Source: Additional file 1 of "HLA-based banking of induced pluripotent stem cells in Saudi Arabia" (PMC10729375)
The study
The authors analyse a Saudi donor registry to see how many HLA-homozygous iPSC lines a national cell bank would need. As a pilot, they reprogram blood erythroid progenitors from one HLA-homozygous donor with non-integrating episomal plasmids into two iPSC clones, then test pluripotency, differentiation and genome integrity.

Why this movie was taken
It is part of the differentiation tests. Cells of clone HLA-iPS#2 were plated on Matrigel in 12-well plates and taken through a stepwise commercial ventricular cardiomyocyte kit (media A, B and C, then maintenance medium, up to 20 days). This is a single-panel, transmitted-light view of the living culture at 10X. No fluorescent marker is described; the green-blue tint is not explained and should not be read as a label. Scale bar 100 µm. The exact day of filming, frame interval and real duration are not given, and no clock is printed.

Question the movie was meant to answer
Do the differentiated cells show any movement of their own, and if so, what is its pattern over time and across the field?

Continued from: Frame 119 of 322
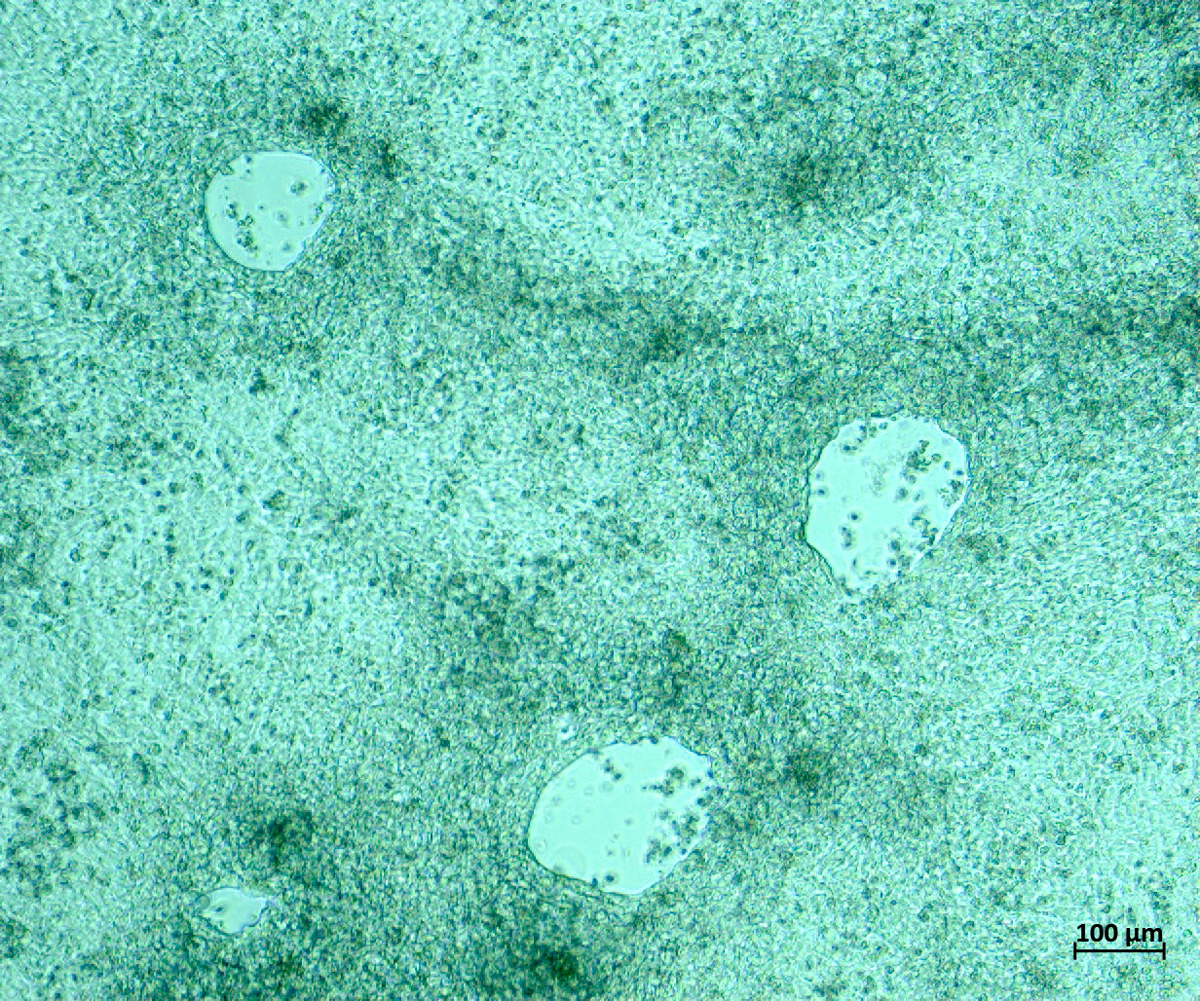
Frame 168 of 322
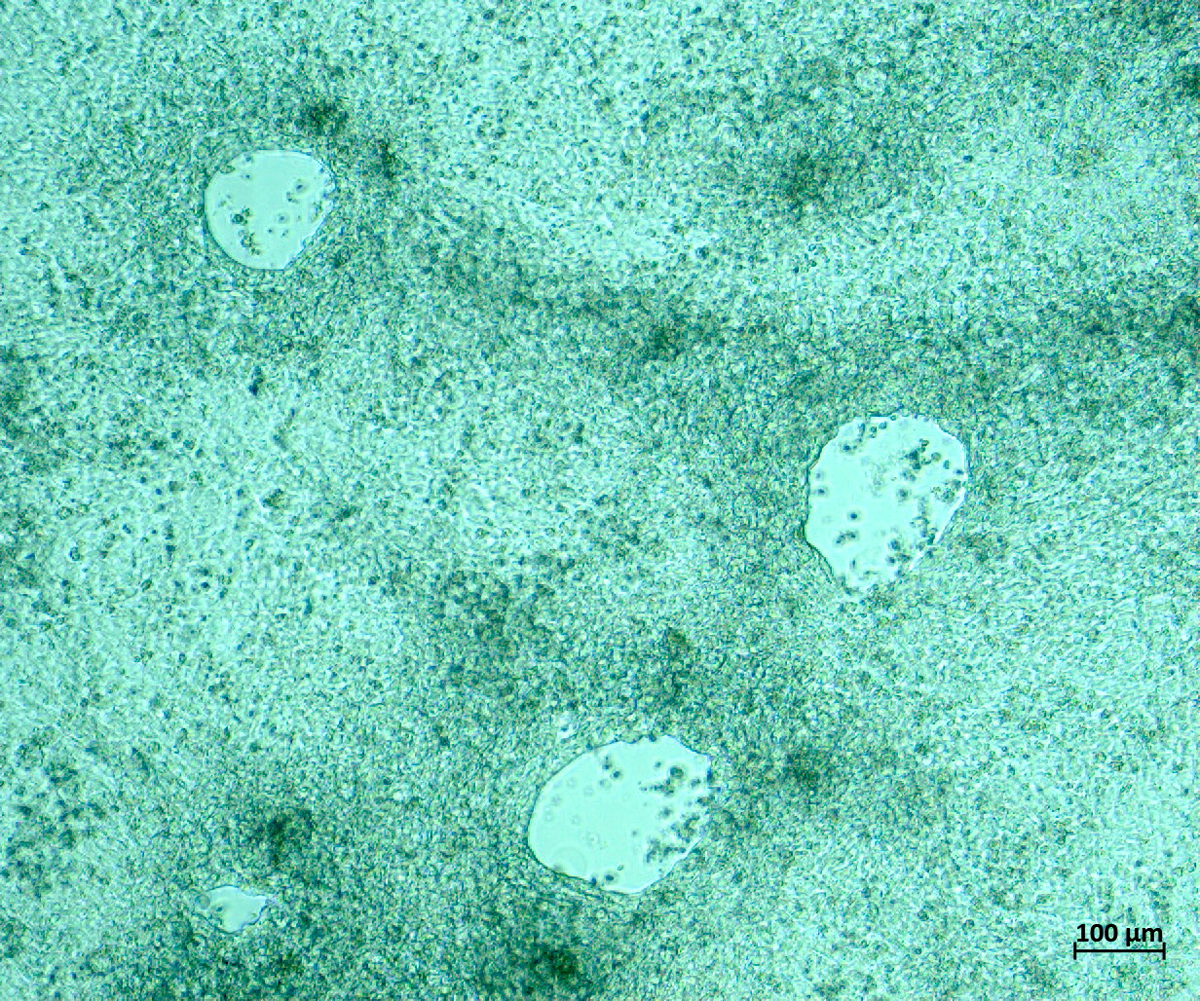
The sheet keeps up its regular, self-driven beat with no sign of tiring: after several more cycles its gaps keep their size and outline, and its cells relax to within a few micrometres of their frame 119 positions. The contraction is therefore fully reversible over this span, and the attachments between cells are holding.

The latest beat repeats the order of events, at about eight frames per cycle. After lying still, the tissue is pulled upward over two frames, roughly 50 µm at the smallest gap but only 15 µm at the right-hand one. It then swings past rest by a more even 30 and 20 µm, and creeps home. The return streaks slant differently from the near-vertical upstroke, so cells trace a narrow loop. That again fits two regions shortening in sequence, probably linked by gap-junction conduction, although uneven elastic recoil is not excluded. Motion blur makes these distances approximate.

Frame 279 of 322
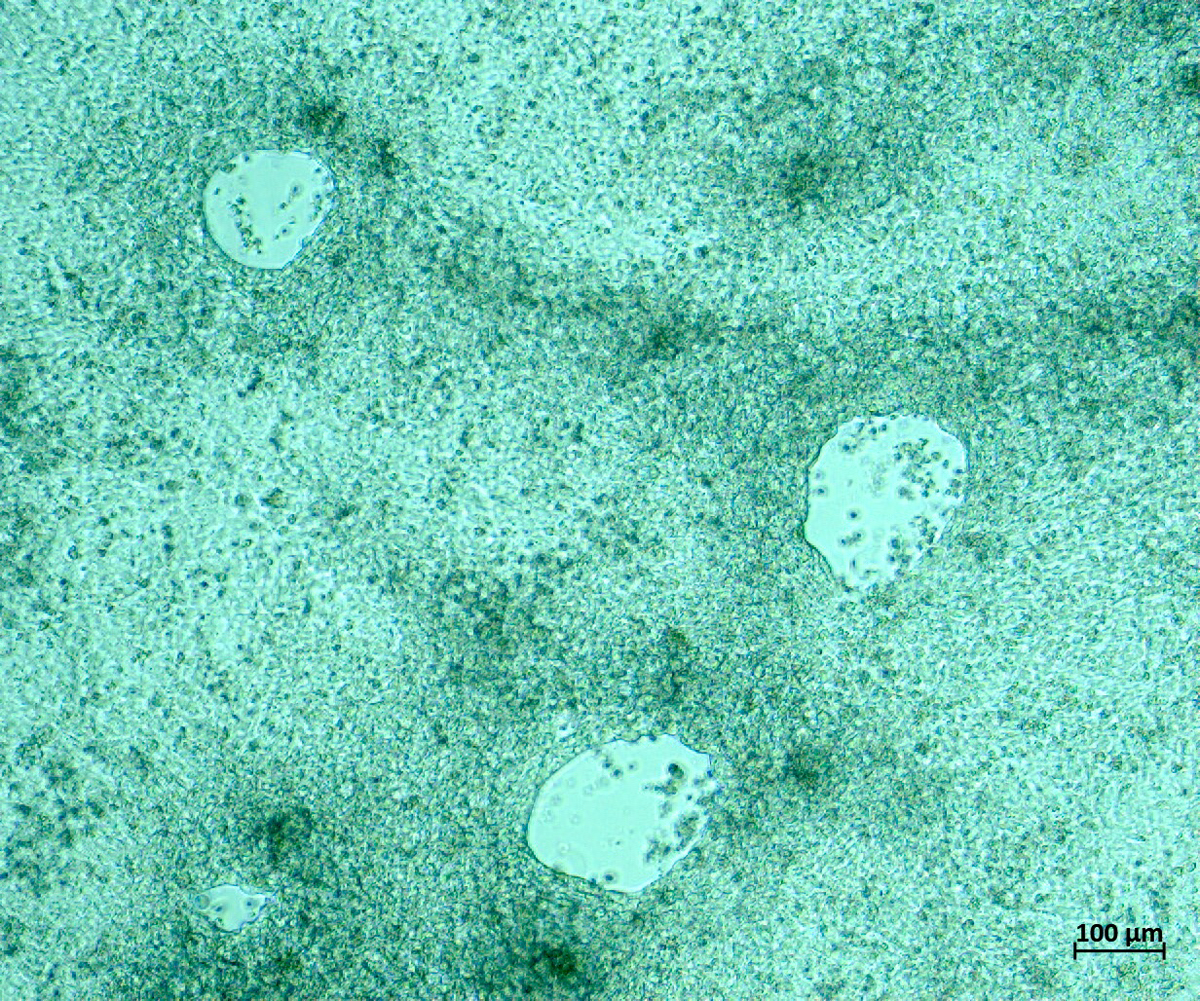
The sheet is still pacing itself and its contraction still reverses fully, but its rhythm has changed: it rests longer between beats. Early in this interval a beat came about every 7.7 frames; from about frame 180 it comes every 8.5–8.9 frames and holds there. The stroke itself keeps the same size and lasts the same number of frames, so only the pause has lengthened. That points to slower pacemaking rather than weaker or slower contraction, although what slowed it cannot be seen. The gap rims relax to within a few micrometres of their frame 168 positions, with no tear or lasting shortening.

The latest beat again joins a fast near-vertical pull to a slanted swing past rest. Cells at the smallest gap rise roughly 45 µm and those at the right-hand gap 10–15 µm, but both swing back about 25 µm beyond rest. The unequal strokes keep two-region contraction plausible, without showing where excitation starts. In other iPSC cardiomyocytes, spontaneous firing is put down largely to a lack of inward rectifier potassium current, while the size of the pacemaker current is disputed [PMC10751953]. Loose bodies have shifted but barely move within a beat while the rim slides past. The motion supports working cardiomyocytes, but does not establish ventricular identity.

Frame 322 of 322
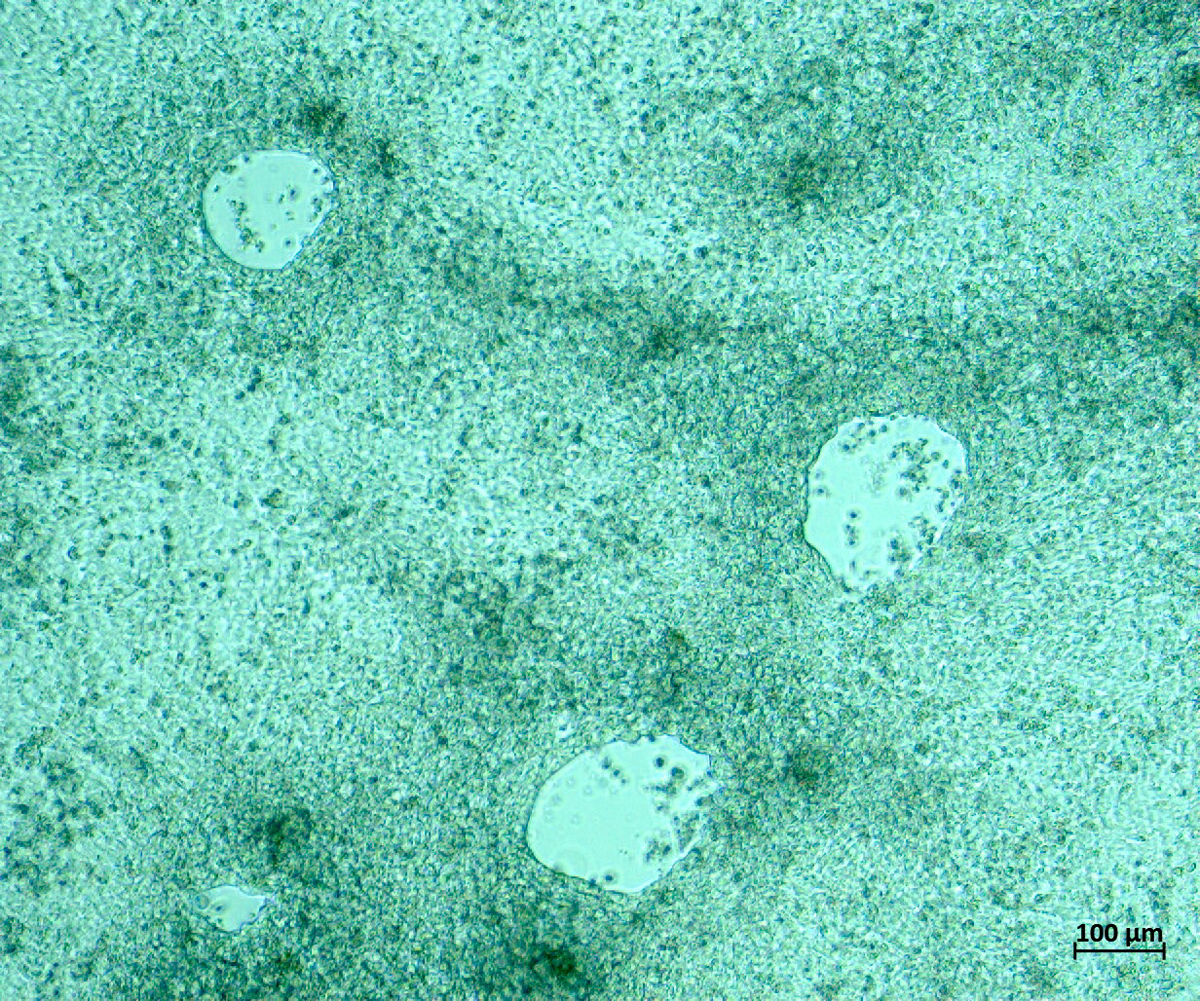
The sheet ends the movie still beating, with no sign of fatigue or arrhythmia: its gaps relax to almost exactly their frame 279 positions and outlines. Beats now follow one another every 8.6–8.7 frames with hardly any variation, as expected if one stable pacemaker drives the whole coupled sheet. About 39 beats have passed in all. After a still pause, a slight onset leads to a fast pull of about 55 µm at the smallest gap but under 20 µm at the right-hand one. The tissue then swings about 40 and 25 µm past rest and settles.

Streaks in the pull and return lean opposite ways, so the cells follow a loop rather than retracing one path. Successive contraction of two coupled regions remains likely, but a single beat is sampled too coarsely to show conduction.

A dark body in the lower large gap that lay over another now sits apart from it, so some bodies are free; beating probably just reshuffles them. The sheet thus moves spontaneously, rhythmically and unevenly across the field, as expected of coupled cardiomyocytes, though without proving their subtype.

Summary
These iPSC-derived cells behave as one mechanically joined sheet that contracts by itself. Probably calcium entry triggers sarcomere shortening, gap junctions spread the excitation, and calcium reuptake lets the tissue lengthen, though the movie shows only the motion.

The movie opens with the tissue creeping to rest. The first strong pull appears at frame 5, when tissue around the smallest gap moves about 65 µm and cells at the right margin only 8–16 µm. The tissue swings about 45 µm past rest by frame 7 and recovers by frame 9. The same stroke then repeats through frame 322, 39 times in all, with no skipped or extra beats and no loss of size. Each beat has a nearly still phase, a fast upward pull, a swing beyond rest and a slower settling. The interval wanders between about 7.6 and 8.3 frames until about frame 180, then steps up and stays near 8.65. Gaps at frames 65, 168 and 322 match frame 1 within a few micrometres, so the sheet neither tears nor stays shortened.

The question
Yes, the cells move on their own, and the movie answers this clearly for rhythm and partly for spatial pattern. Frames 4, 5, 7 and 9 show rest, pull, return and recovery, and every later beat repeats them. Loose bodies in the larger gaps stay nearly put while rims slide past, which argues against dish movement, and no external pacing is described. Across the field, motion is shared but graded: largest around the smallest gap, about half that at the right-hand gap, and least at the upper right margin. Single beats are sampled too coarsely to show timing, but all 39 combined show the pull starting across the field within about a tenth of a frame, slightly earlier toward the upper edge. The return crosses rest about a quarter of a frame later at the smallest gap than around the right-hand gap. Real beat rate, conduction speed, cardiomyocyte purity and ventricular identity cannot be judged.

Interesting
1. The beat slows in a step. Intervals lengthen by roughly 13% near frame 180, from about 7.7 to 8.65 frames, and also become steadier. The stroke keeps its duration and size, so only the pause grows, which argues against a changed frame rate and for a change in pacemaking. A switch to a slower pacemaker site, or altered temperature or pH, could explain it; in other iPSC cardiomyocytes the beat slows on cooling [PMC10098744], though a step is less expected from gradual cooling. Confidence is high for the longer pause in frames, low for cause. Timestamped recording under controlled temperature and CO2 would test it.

2. Much of the shortening probably happens outside this view. At frame 5, tissue near the upper edge on the left already moves about 45 µm, while the distances between gaps change only by a few percent. The moving region may be passive or weakly attached to the Matrigel. Confidence is moderate. Wider-field strain mapping, with troponin T and focal-adhesion staining, would separate contractile, passive and loosely attached areas.

3. Cells follow a loop and swing past rest, perhaps because two regions contract in sequence; uneven recoil is the alternative. The later return around the smallest gap fits either. Confidence is low to moderate. Fast calcium or voltage imaging, then blebbistatin to stop motion while following excitation, would test this.

